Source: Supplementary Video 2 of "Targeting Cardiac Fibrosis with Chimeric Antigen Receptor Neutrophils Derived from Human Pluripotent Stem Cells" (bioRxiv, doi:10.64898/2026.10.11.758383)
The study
The authors make neutrophils from human pluripotent stem cells (H9 line) that carry a chimeric antigen receptor (CAR) against fibroblast activation protein (FAP), a surface marker of activated cardiac fibroblasts, and test how these neutrophils act on such fibroblasts in culture, in organoids and in mice.

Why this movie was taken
It is part of the 2D co-culture tests. It is a magnified view of Supplementary Video 1, chosen to show individual cells. Epicardial fibroblasts, also made from human pluripotent stem cells and activated with TGF-beta and serum, express GFP (green). FAP CAR neutrophils were added at 10 per fibroblast; no fluorescent label is described for them. Green is overlaid on a grey transmitted-light image. The source video was taken at 10x, one image about every 5 min for 24 h, at 37 °C and 5% CO2. The printed clock runs from 00:00 to 08:47, most likely hours:minutes. Single panel, no scale bar, no control condition in this movie.

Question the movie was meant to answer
How do individual CAR neutrophils and GFP-expressing fibroblasts behave towards each other over several hours, and does the fibroblasts' shape or green signal change or stay the same?

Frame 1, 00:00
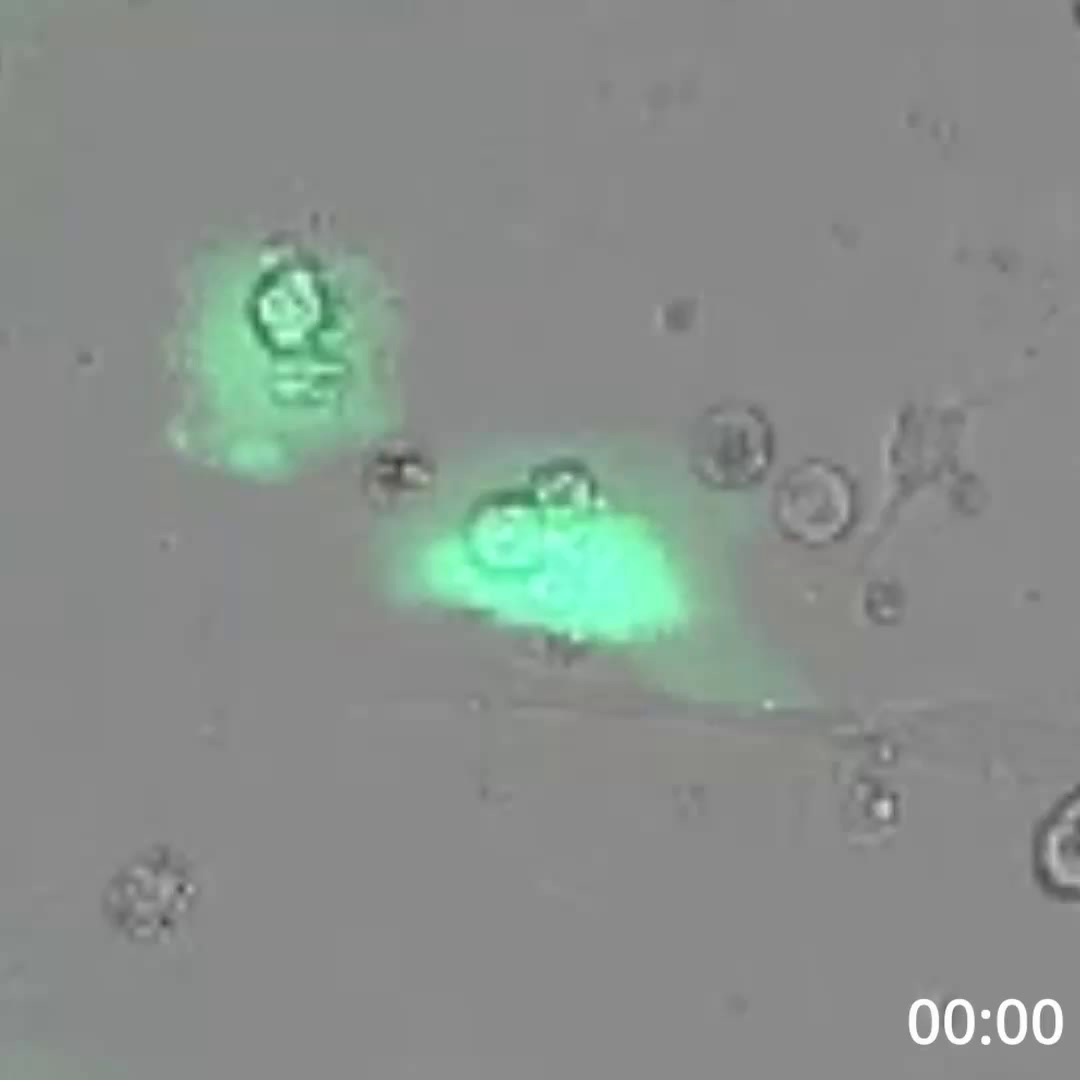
The culture pits two human stem-cell-derived cell types against each other. Epicardial fibroblasts, activated by TGF-beta and serum, flatten onto the dish, pull on it through actin stress fibres and adhesions, and are expected to display FAP. Neutrophils are small, short-lived phagocytes that crawl and probe surfaces. When the CAR binds FAP, it should trigger the neutrophil's own weapons; in other work, stem-cell-derived CAR neutrophils form immunological synapses with tumour cells within about 2 h and kill partly through phagocytosis and reactive oxygen, while also releasing TNF-alpha [PMC10119091]. The movie asks whether contact leads to injury. Cytosolic GFP reports on this, because a cell with an intact membrane keeps it, while a ruptured cell loses it quickly.

At the start both GFP-positive fibroblasts look intact. One is broad and evenly dim; the other has a bright, thick body and fainter, thin extensions, so its brightness partly reflects cell thickness as well as expression. Rounded cells, probably neutrophils, already sit on or against both: at least one over the dimmer fibroblast and two at the edge of the brighter one. Others rest nearby, mostly round and not polarised for crawling. Contact has therefore begun without visible collapse, but a still frame cannot separate CAR-driven binding from chance settling, and overlap does not prove engulfment.

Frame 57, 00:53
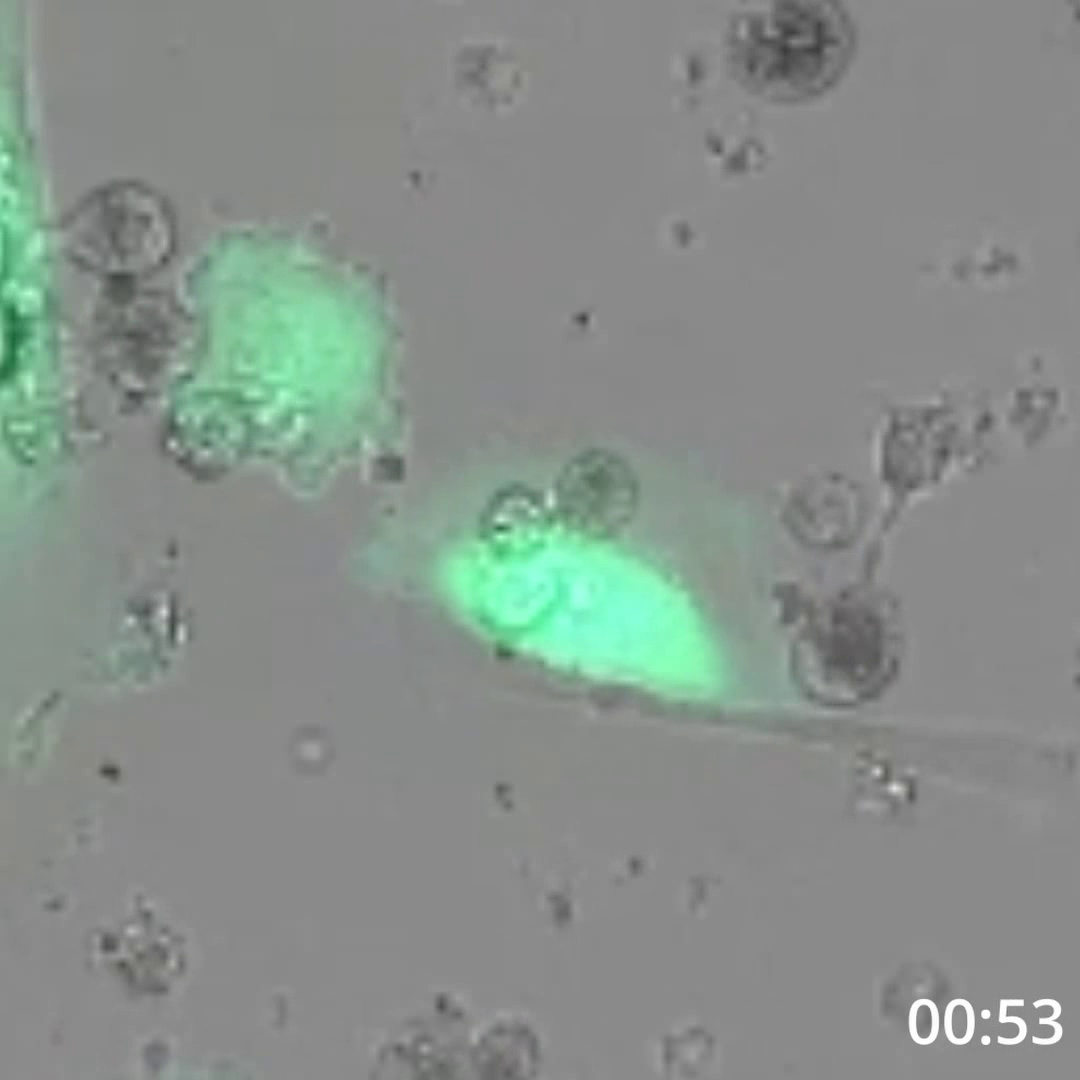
Neutrophil contact is building up while the fibroblasts stay alive and motile. A small round cell, probably a neutrophil, travels with the brighter fibroblast's upper edge, and a darker one joins it from the side, moving only a cell diameter or two in about half an hour. The first contact lasts the whole interval, which fits adhesion better than chance settling but does not prove CAR binding to FAP. The larger ring now sits well within this fibroblast's GFP, but in transmitted light it keeps the size and sharp dark rim of the free round cells, so it is more likely a third cell lying on top than the fibroblast's own nucleus.

The dimmer fibroblast repeatedly pushes out and withdraws rounded lobes around its edge, probably through actin-driven ruffling or blebbing, while a round cell shifts from its upper to its lower margin. The brighter one draws in its thin extension and becomes a smoother, compact spindle. Both keep their GFP, so neither shows membrane rupture. A third GFP-positive fibroblast, carrying several round cells, spreads in alongside, and more granular cells gather nearby.

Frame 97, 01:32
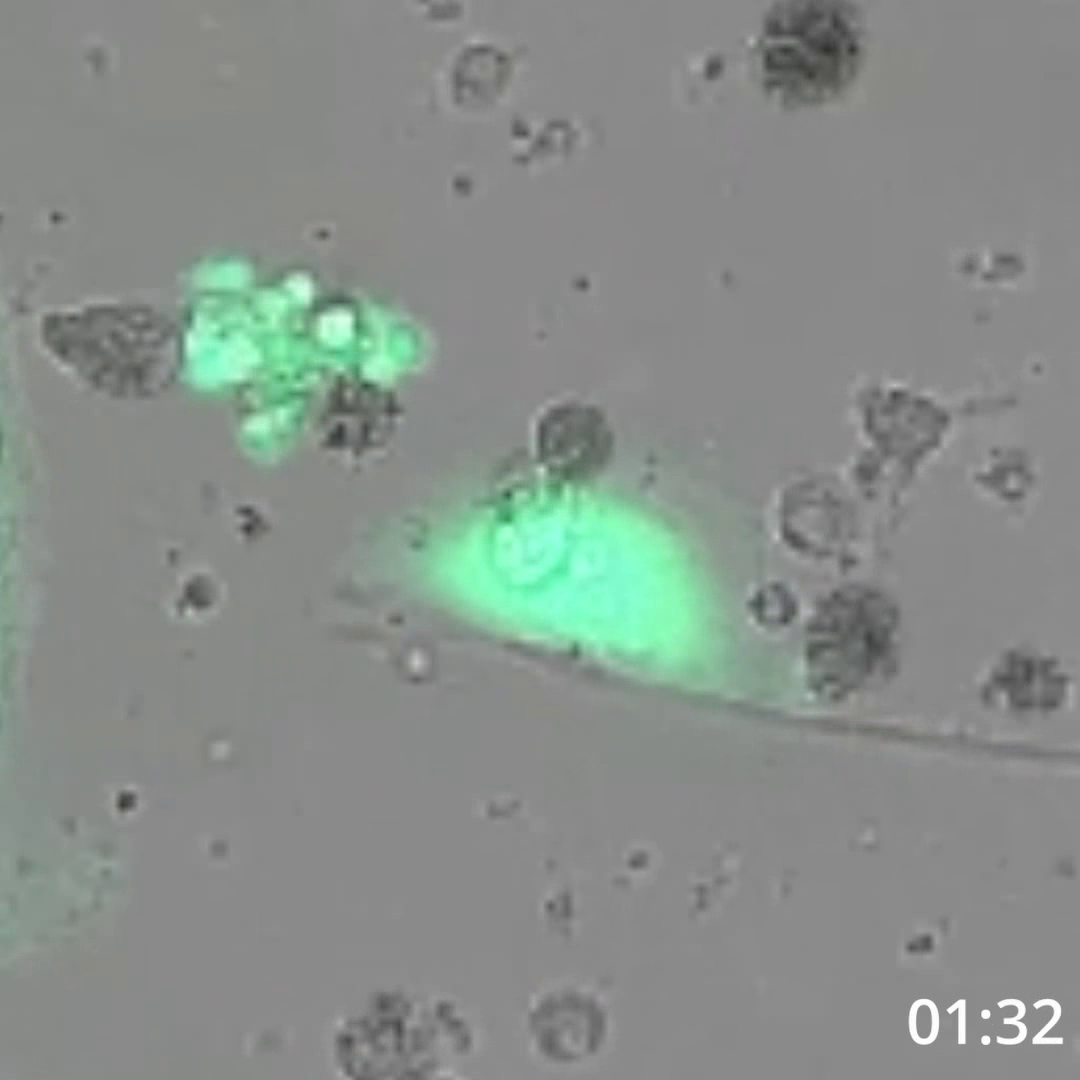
The dimmer fibroblast is dying, probably by apoptosis. It is still spread at 01:01, but the very next image, at 01:02, shows it pulled off the dish into a small body with bulging lobes, and by 01:13 it is a cluster of blebs that keeps shifting through 01:32. This is what happens when adhesions fail while actomyosin contraction continues; in other cells, caspase-cleaved ROCK1 drives it [PMC8087448]. Its area nearly halves while its mean GFP rises by almost half and the summed signal does not increase, so the cytoplasm is being gathered into thicker lobes. GFP is largely kept, so membranes are mostly sealed and early lysis is unlikely. The lobes seen earlier may have been an early sign of this.

The probable neutrophil already attached to it stays against its lower side throughout, but turns from a bright, sharply rimmed sphere into a dark, granular cell by 01:32, perhaps settling lower or failing itself. Another turns from round to tapered and meets the blebs by 01:32. That fits killing followed by probing of the remains, but without a control the CAR's role is unproven, and no uptake is visible.

The brighter fibroblast, with round cells still attached, stays spread and GFP-positive, so contact alone does not bring rapid death. The third withdraws from its neighbours.

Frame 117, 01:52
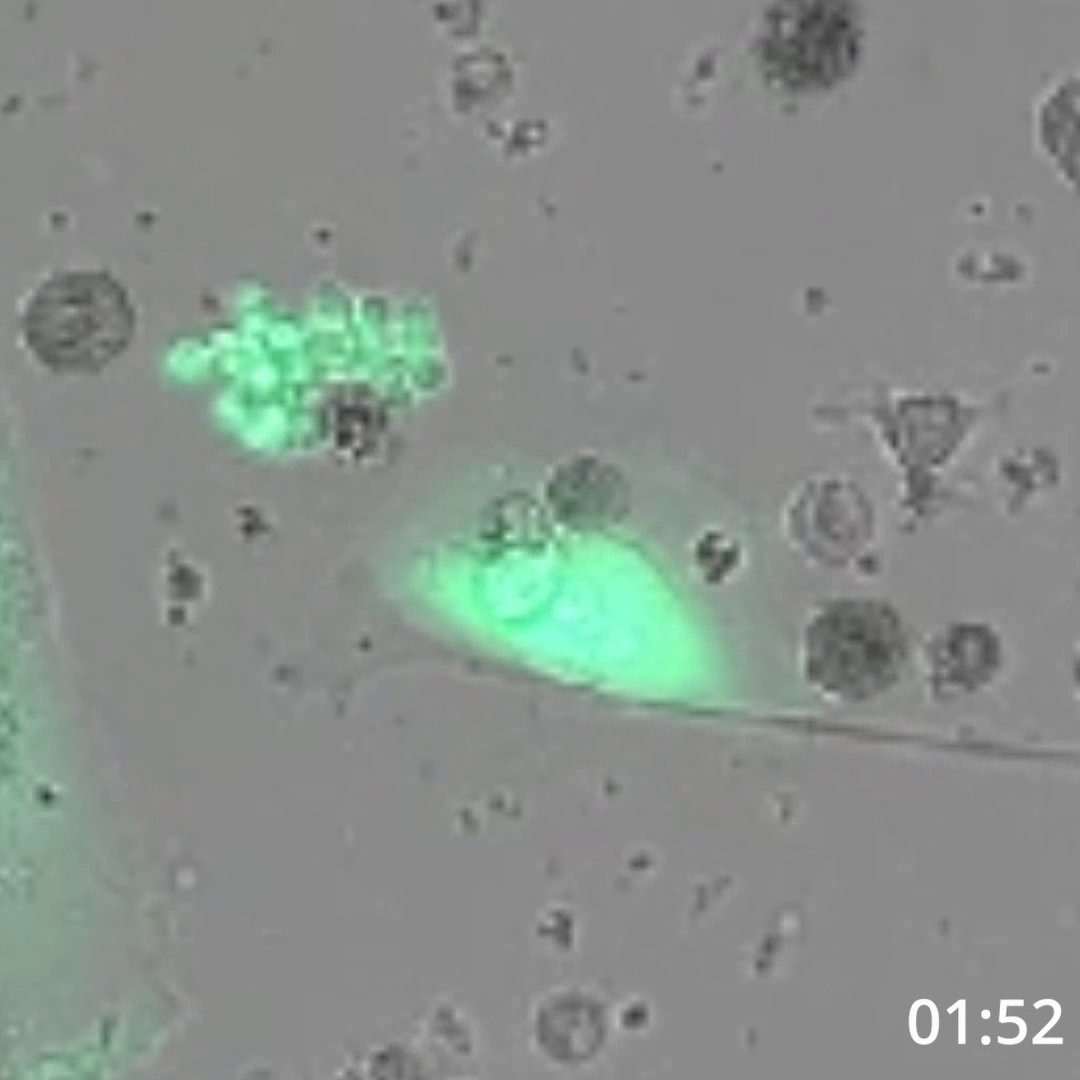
The dying fibroblast is moving from large-scale blebbing to fragmentation. Its few big lobes divide or are replaced by many small, similar-sized beads by 01:52, while the cluster stays together. This is typical of late apoptosis, when contraction and membrane remodelling package the cytoplasm into apoptotic bodies. The beads still hold GFP, so most appear sealed, though some on the far side look dimmer, perhaps because they are thinner or starting to leak.

The tapered probable neutrophil rounds up by 01:40 and lets go of the remains, so its contact was brief probing. The granular one below stays put without visibly acquiring GFP, so uptake is still not evident.

The brighter fibroblast survives: its thick body shifts slightly away from the attached round cells at its upper edge, while a thin GFP-positive lamella now shows around and beyond them. The larger ring is carried along with the body and keeps its sharp dark rim, as expected for a firmly attached cell riding on top. The third fibroblast reverses its withdrawal, pushing out a lobe by 01:42 and then a broad sheet, so it is still motile.

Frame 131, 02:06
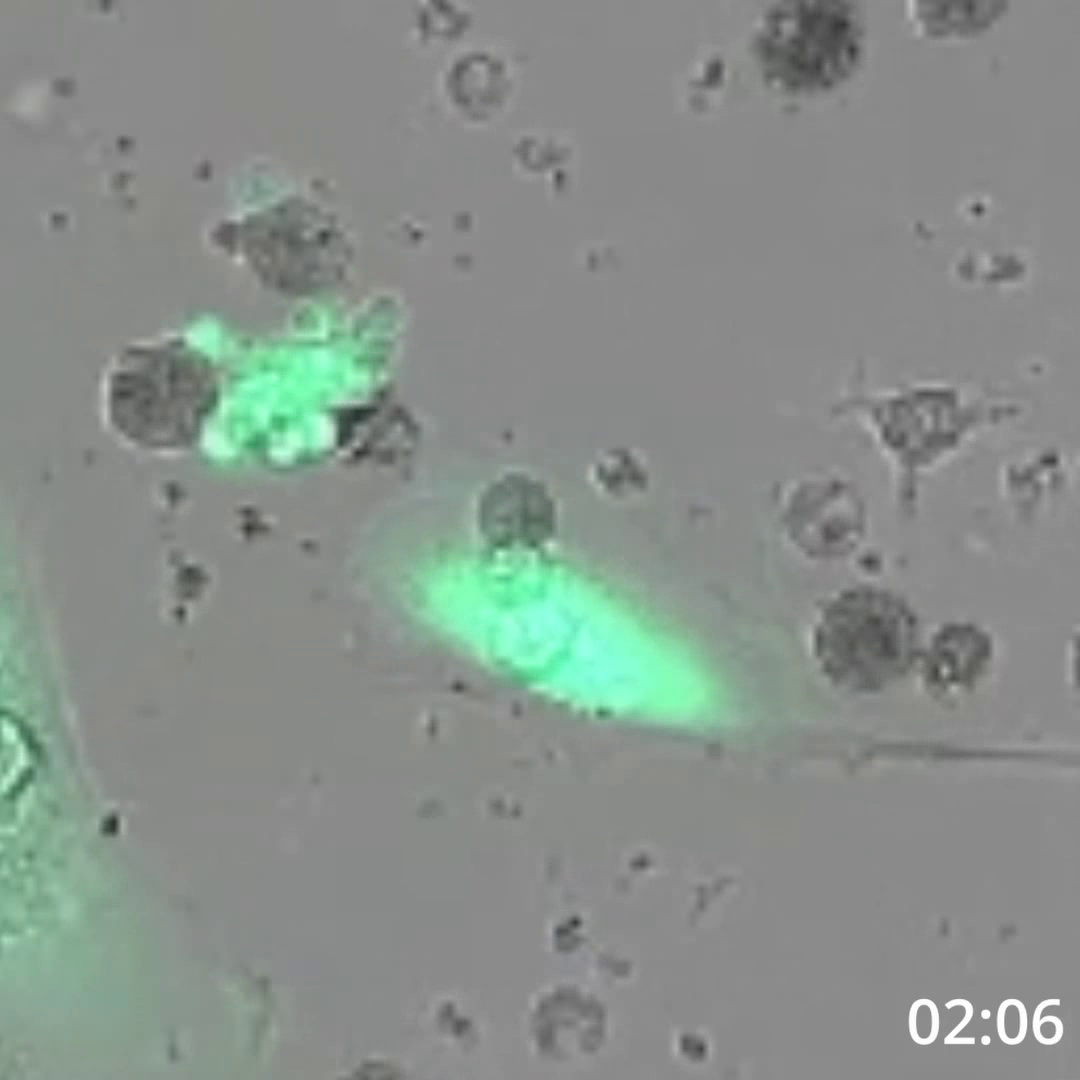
The apoptotic remains are compacting while other cells gather around them. By 01:57 the loose bead chain has folded around the granular cell on its lower side, and by 02:06 it is a dense mass, with a few beads at its upper edge reduced to faint outlines. Most fragments still hold GFP; those pale ones have probably leaked, as happens in secondary necrosis, or are simply thin. The granular cell stretches along the mass from 02:01, while a large round cell reaches its left side and another arrives above. These could be phagocytes responding to the corpse, but round, unpolarised cells may equally have drifted in. The upper one has a faint GFP patch beside it, of unknown origin, so uptake remains unproven.

The brighter fibroblast narrows but stays attached and GFP-positive. Its body moves back beneath the paler attached cell, reversing its earlier shift away, and the second round cell now sits at the same spot: persistent contact without visible killing. The third fibroblast keeps remodelling its edge.

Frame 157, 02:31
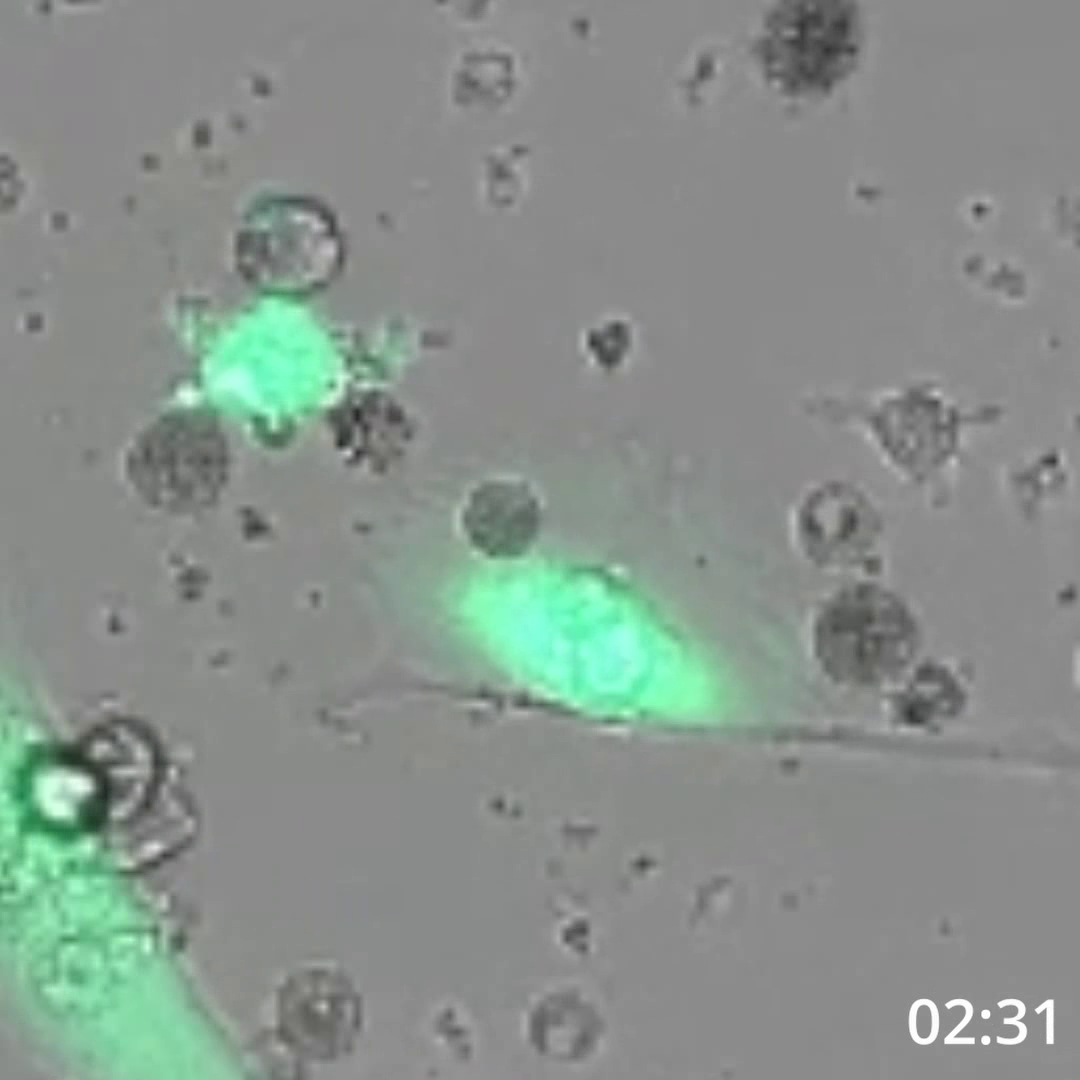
The dead fibroblast's remains are settling into one compact, GFP-filled body with small, paler fragments around it. From 02:15 the loose beads gather into a core, probably by residual contraction and adhesion between fragments. The core's retained GFP argues against wholesale rupture. One bead overlies the large round neighbour at 02:15–02:19, but by 02:23 that cell has shifted below and shows no GFP, so this was contact without lasting uptake.

The cell above the remains changes from granular to a clear balloon with its contents pushed aside. Similar GFP-negative balloons appear beside the third fibroblast. These are probably neutrophils swelling as their membranes fail, though large vacuoles are possible; CAR activation or ordinary short lifespan could be the cause.

The third fibroblast narrows into a brighter band as its cytoplasm thickens, and remains attached. In the brighter fibroblast, the thick body slides away from the pale round cell, which is left over the thin lamella, while the small round cell and the larger sharply rimmed one travel with the body. Its GFP persists, so hours of contact with three attached cells have still not killed it.

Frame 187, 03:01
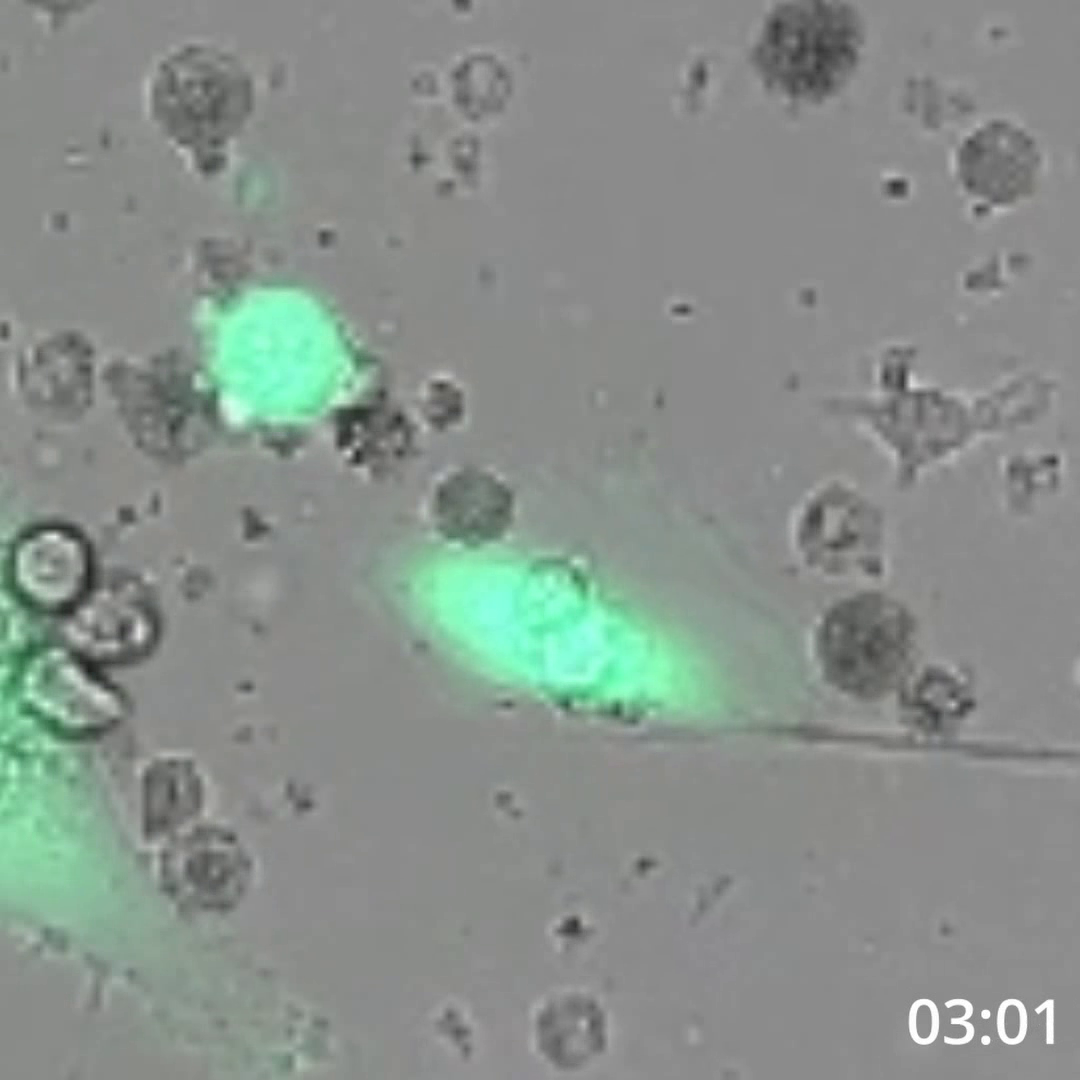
The dead fibroblast's remains finish compacting. Its angular core rounds into a smooth, brightly GFP-filled ball by 02:51, as surface tension and residual contraction outweigh its lost adhesions. Retained GFP still argues against wholesale lysis. The large left-hand neighbour turns irregular against it, probably adhering or probing, but gains no visible GFP.

The balloon above the remains collapses between 02:36 and 02:41, then breaks up or disperses, leaving granular scraps and a faint GFP patch. That supports a failing cell. Beside the third fibroblast, however, granular cells at 02:41 are followed by a clear balloon at 02:46. If this is the same cell, swelling there is reversible, so I should not have grouped all the balloons as membrane failure.

The third fibroblast spreads, sharply retracts by 02:46, then extends a thin sheet: active motility despite continuing contact. The brighter fibroblast loses its thin left-hand process late and its body shifts that way, still GFP-filled with all three round cells in contact. Neither shows the first fibroblast's collapse.

